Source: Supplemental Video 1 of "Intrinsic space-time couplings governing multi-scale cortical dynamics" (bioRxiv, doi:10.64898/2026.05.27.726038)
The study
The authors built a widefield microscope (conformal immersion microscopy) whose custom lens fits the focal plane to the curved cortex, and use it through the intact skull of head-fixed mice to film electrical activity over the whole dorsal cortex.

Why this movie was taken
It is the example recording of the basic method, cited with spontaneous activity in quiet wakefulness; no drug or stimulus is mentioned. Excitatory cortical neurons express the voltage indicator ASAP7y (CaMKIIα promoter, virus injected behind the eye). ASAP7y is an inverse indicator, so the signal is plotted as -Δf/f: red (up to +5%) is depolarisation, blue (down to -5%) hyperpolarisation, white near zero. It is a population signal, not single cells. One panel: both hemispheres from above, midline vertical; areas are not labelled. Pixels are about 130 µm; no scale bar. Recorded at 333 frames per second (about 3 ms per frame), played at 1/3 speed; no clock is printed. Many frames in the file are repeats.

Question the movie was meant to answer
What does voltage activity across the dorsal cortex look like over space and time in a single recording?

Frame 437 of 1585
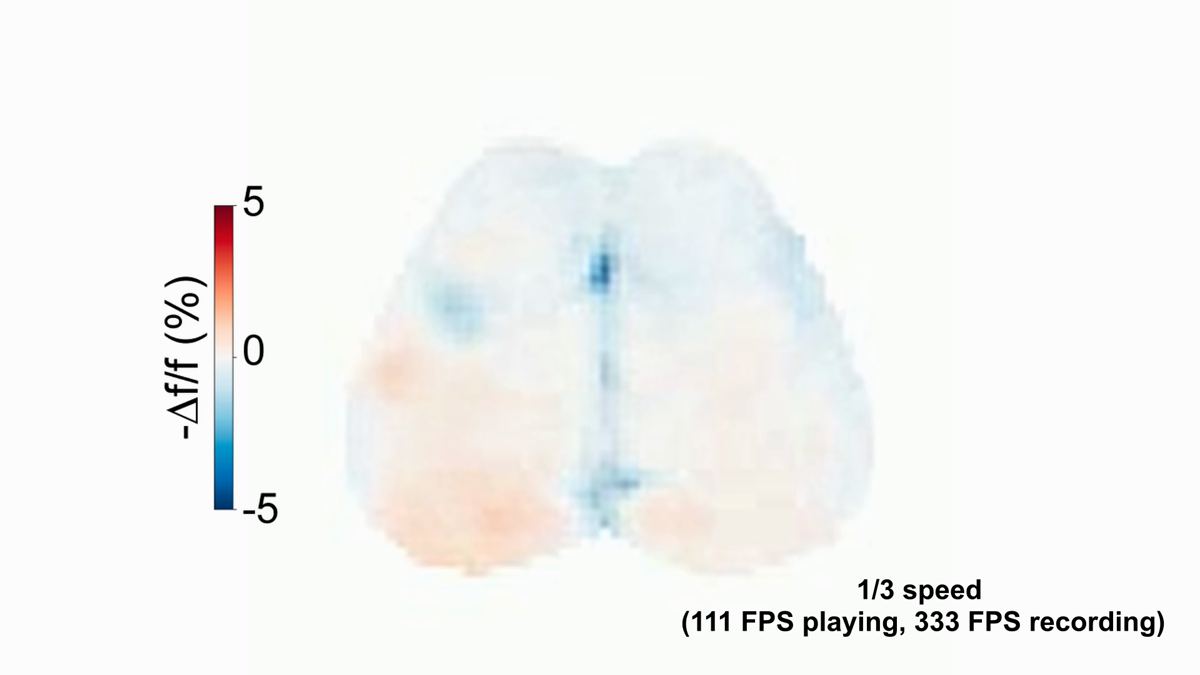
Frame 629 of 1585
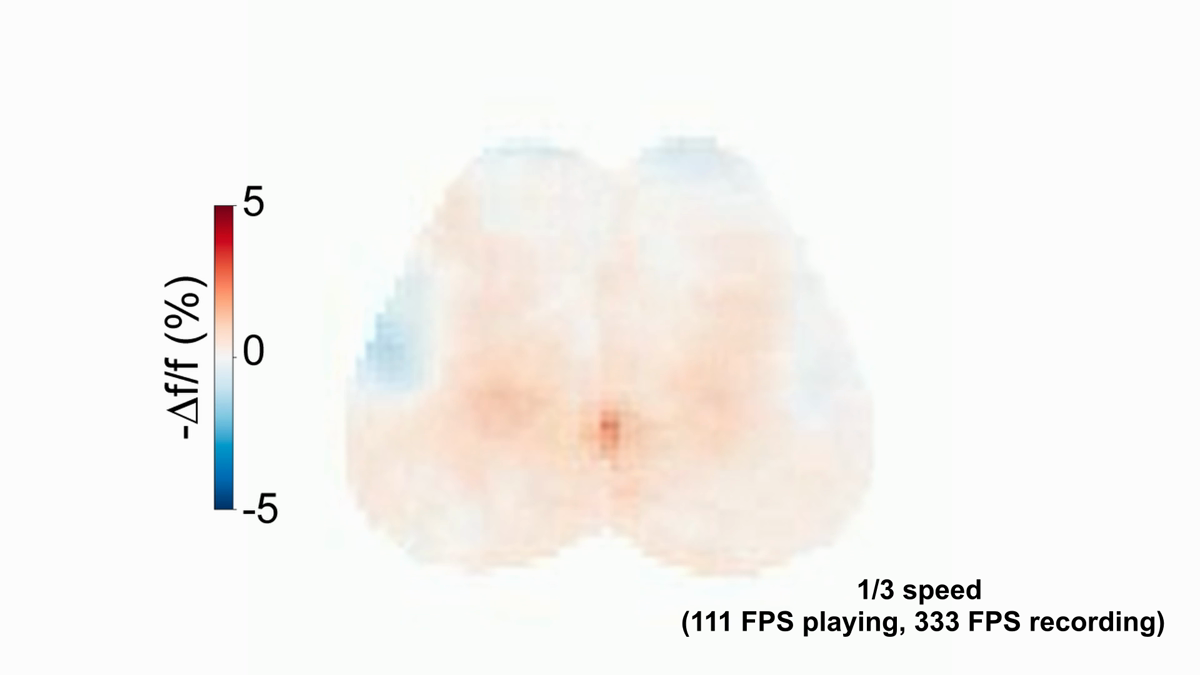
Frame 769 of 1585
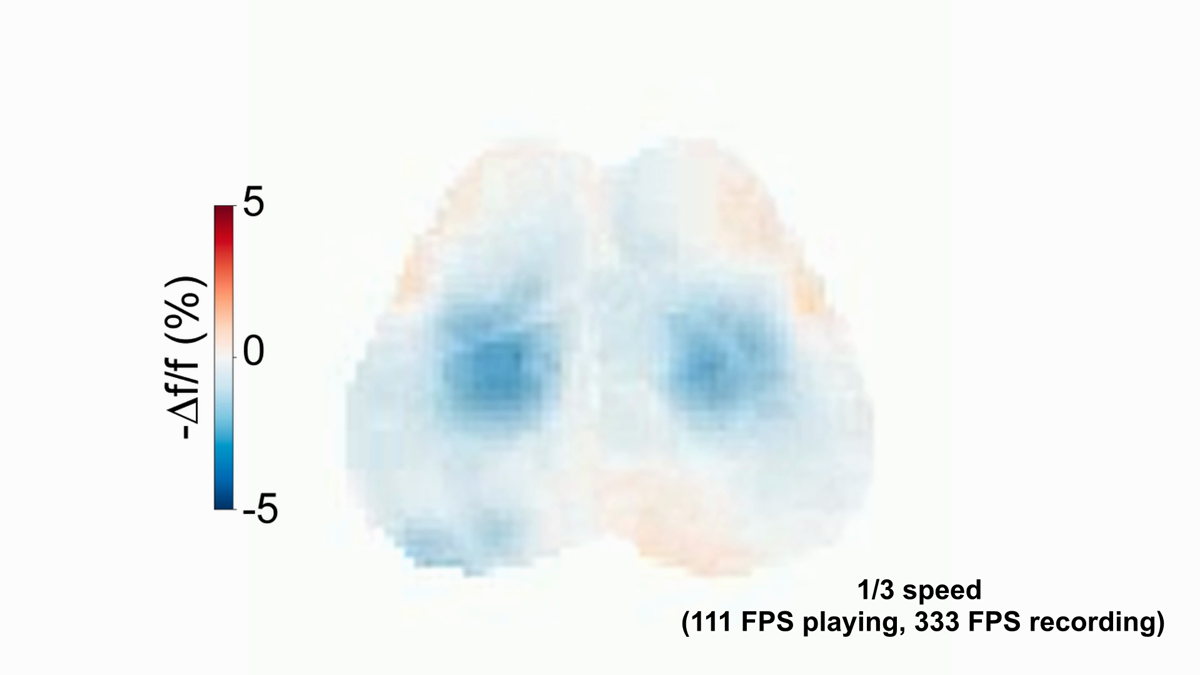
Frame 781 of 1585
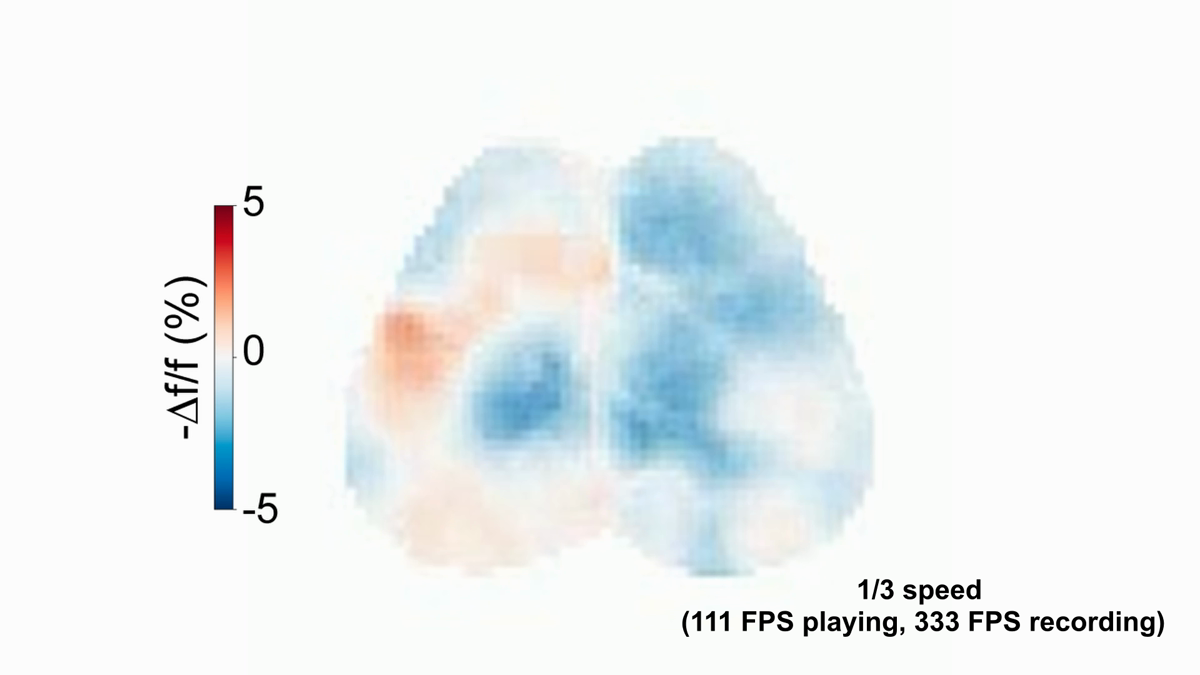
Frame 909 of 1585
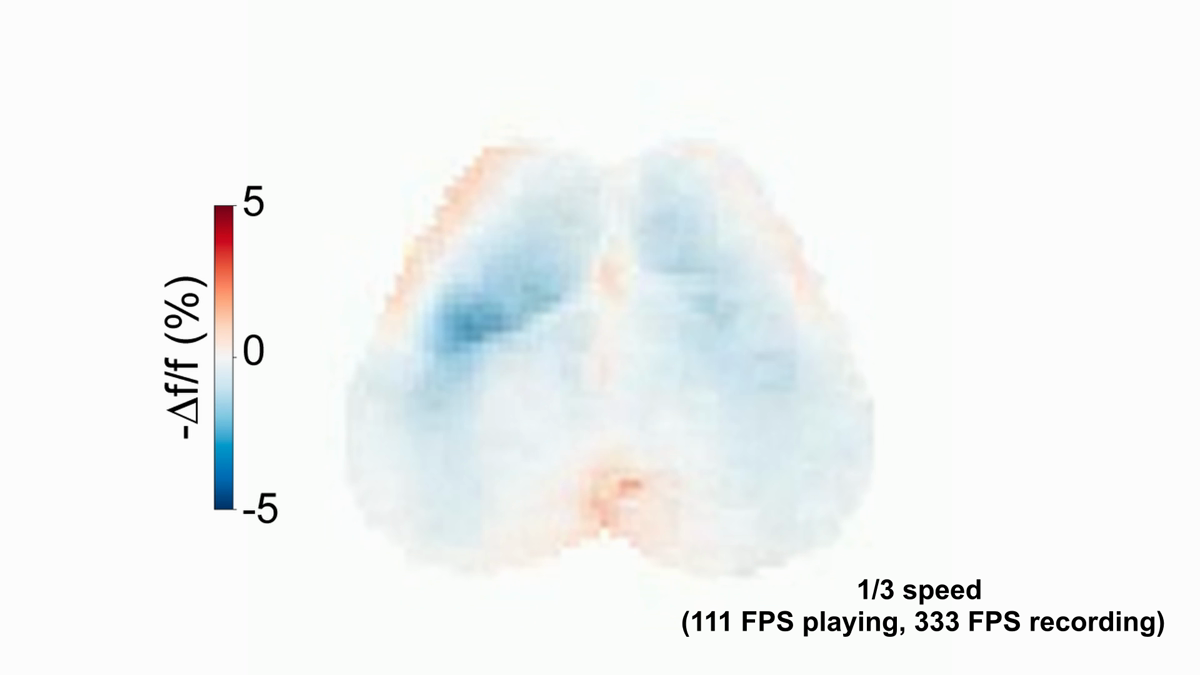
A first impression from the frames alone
One lateral module repeatedly acts on its own, with either sign. Frames show: in hemisphere A, a spot about 1 mm or less is hyperpolarised almost alone at 375, depolarised to about 3% during the sensorimotor trough at 913, and weakly depolarised at 937 and 1023, each time at about the same site. Close to its mirror site, hemisphere B is hyperpolarised at 629-634, depolarised at 781 and spared in the trough at 1541. Both lateral sites drop out of the broad surge early at 1369. Inference: this module probably has its own thalamic or recurrent drive and couples only loosely to the shared swings and to its partner. The notes treated these as unrelated focal events.

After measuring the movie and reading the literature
Whisker-related side patches are often least mirror-synchronised
In this awake mouse a patch about 1 mm wide on the side of the brain, probably in or next to the whisker touch area, twice clearly acted on one side only, although most of the time it and its partner follow the rest of the cortex.

The boldest part of the first reading, a lateral module acting alone with either sign, must be narrowed. On the right the place is real: 9 of 9 frames put a spot about 1.0-1.2 mm wide within about 0.2 mm. They are 4 events, and 2 of 4 exceed 2.5 SD after the rest of cortex is regressed out. Frame 913 is the strong one (7.7 SD; +2.7% while its mirror reads -2.2%). The blue spot at 376 follows a red spot at 367-370 in the same place; its own residual is -1.8 SD. On the left, 0 of 5 listed frames pass 2.5 SD and most are broad bands. An unlisted left spot at 1126 does pass (3.0), slightly off the mirror position.

The patch is not loosely coupled to everything. Other cortex predicts 86-93% of its variance, and the residuals of the two sides correlate weakly and positively. It does have the lowest left-right correlation of 92 sites (0.82, median 0.92) and the fourth largest residual, but neighbouring lateral sites are close and a medial spot has larger residuals.

In other movies the asymmetry peak is at a similar lateral place in 5 of 10 panels: 5 of 6 saline, LSD and undrugged panels, 0 of 4 ketamine and diazepam panels; SV3 voltage peaks posteriorly instead. With posterior cortex cut away, the homotopic minimum is there in 6 of 10. Left-minus-right voltage and calcium agree in neural sign in 5 of 5 recordings (r 0.38-0.53), which speaks against blood or movement. Agreement is equally good under ketamine, so this does not show that the site is special.

Best explanation: the lateral whisker node, with shared bilateral swings plus a small one-sided part. A whisker puff activates a similar spot and the paper's "active sensory" element peaks there. Seen: place, size, asymmetry. Untested: whisker identity, thalamic or recurrent source, movement or sound triggers and any drug effect. The counts cover one mouse here and short clips elsewhere.

The paper shows similar lateral spots in Fig 1f and high-frequency homotopic desynchrony in ED Fig 2f, but calls the homotopic map homogeneous. Figs 4-5 and ED Figs 1 and 4-9 were not opened; no calls remain. The nearest paper opened, PMC6510533, reports that bilaterality falls away from the midline but calls S1 strongly bilateral. What is left as new is a compact lateral minimum with occasional one-sided events: a new case of a known kind.

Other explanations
1. Travelling fronts or map borders passing the site. Fits 781, 1369, 1540 (1.7-2.3 mm bands, 3 of 5 left frames); does not fit 913, where the rest of both hemispheres is flat or hyperpolarised. About 60% for the left list, 15% for 367-376 and 913.
2. S2 or auditory cortex, perhaps with room sound. The main-movie site lies at lateral fraction about 0.82, against 0.69-0.77 in the other movies, though registration may differ. About 25%.
3. Edge, noise, compression or vessels. Against: lower-amplitude edge sites have higher homotopic r and V and Ca asymmetries agree in sign (no such calcium check exists for the main movie). About 7%.
4. Autonomous module of either sign, as first proposed. Against: 86-93% of variance predicted from elsewhere; the one clean hyperpolarised spot follows a depolarisation. About 8%.
5. One-sided whisker movement or touch. A subtype of the preferred explanation; untested.

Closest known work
Nearest: PMC6510533 (passages read), Shimaoka 2019, widefield voltage and calcium in awake mice split into bilateral and left-minus-right parts. Same: bilaterality is regional and falls with distance from the midline. Differs: named exceptions are monocular V1 and M2, and S1 is called strongly bilateral. Left as new: a compact lateral minimum with occasional one-sided events.
PMC8253780 (passages read): both barrel cortices recorded in awake mice; correlation strong in quiet, reduced by whisking. No map, no focal events.
PMC7026117 (passages read): spontaneous sensory motifs in limb and barrel cortex, stated to be bilateral.
PMC11035633 (passages read): regional homotopic calcium connectivity across sleep states; its barrel value was not seen.
Mohajerani 2010: seen only as a citation inside PMC6510533, not opened.

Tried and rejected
A ridge model with the mirror as predictor gave residual left-right r of -0.25, an artefact of that predictor; the model without it gave +0.22. DoG blob detection missed weak listed events (376, 628, 634, 937, 1540) and marked mask edges. A local/total DoG ratio was dominated by edges. No heartbeat line was found to fix the time base. Frames between kept ones cannot be viewed. The 1-of-20 shared-event count is not evidence of independence by itself: chance alone would give about 0.2 shared frames, and it was not repeated at control sites.

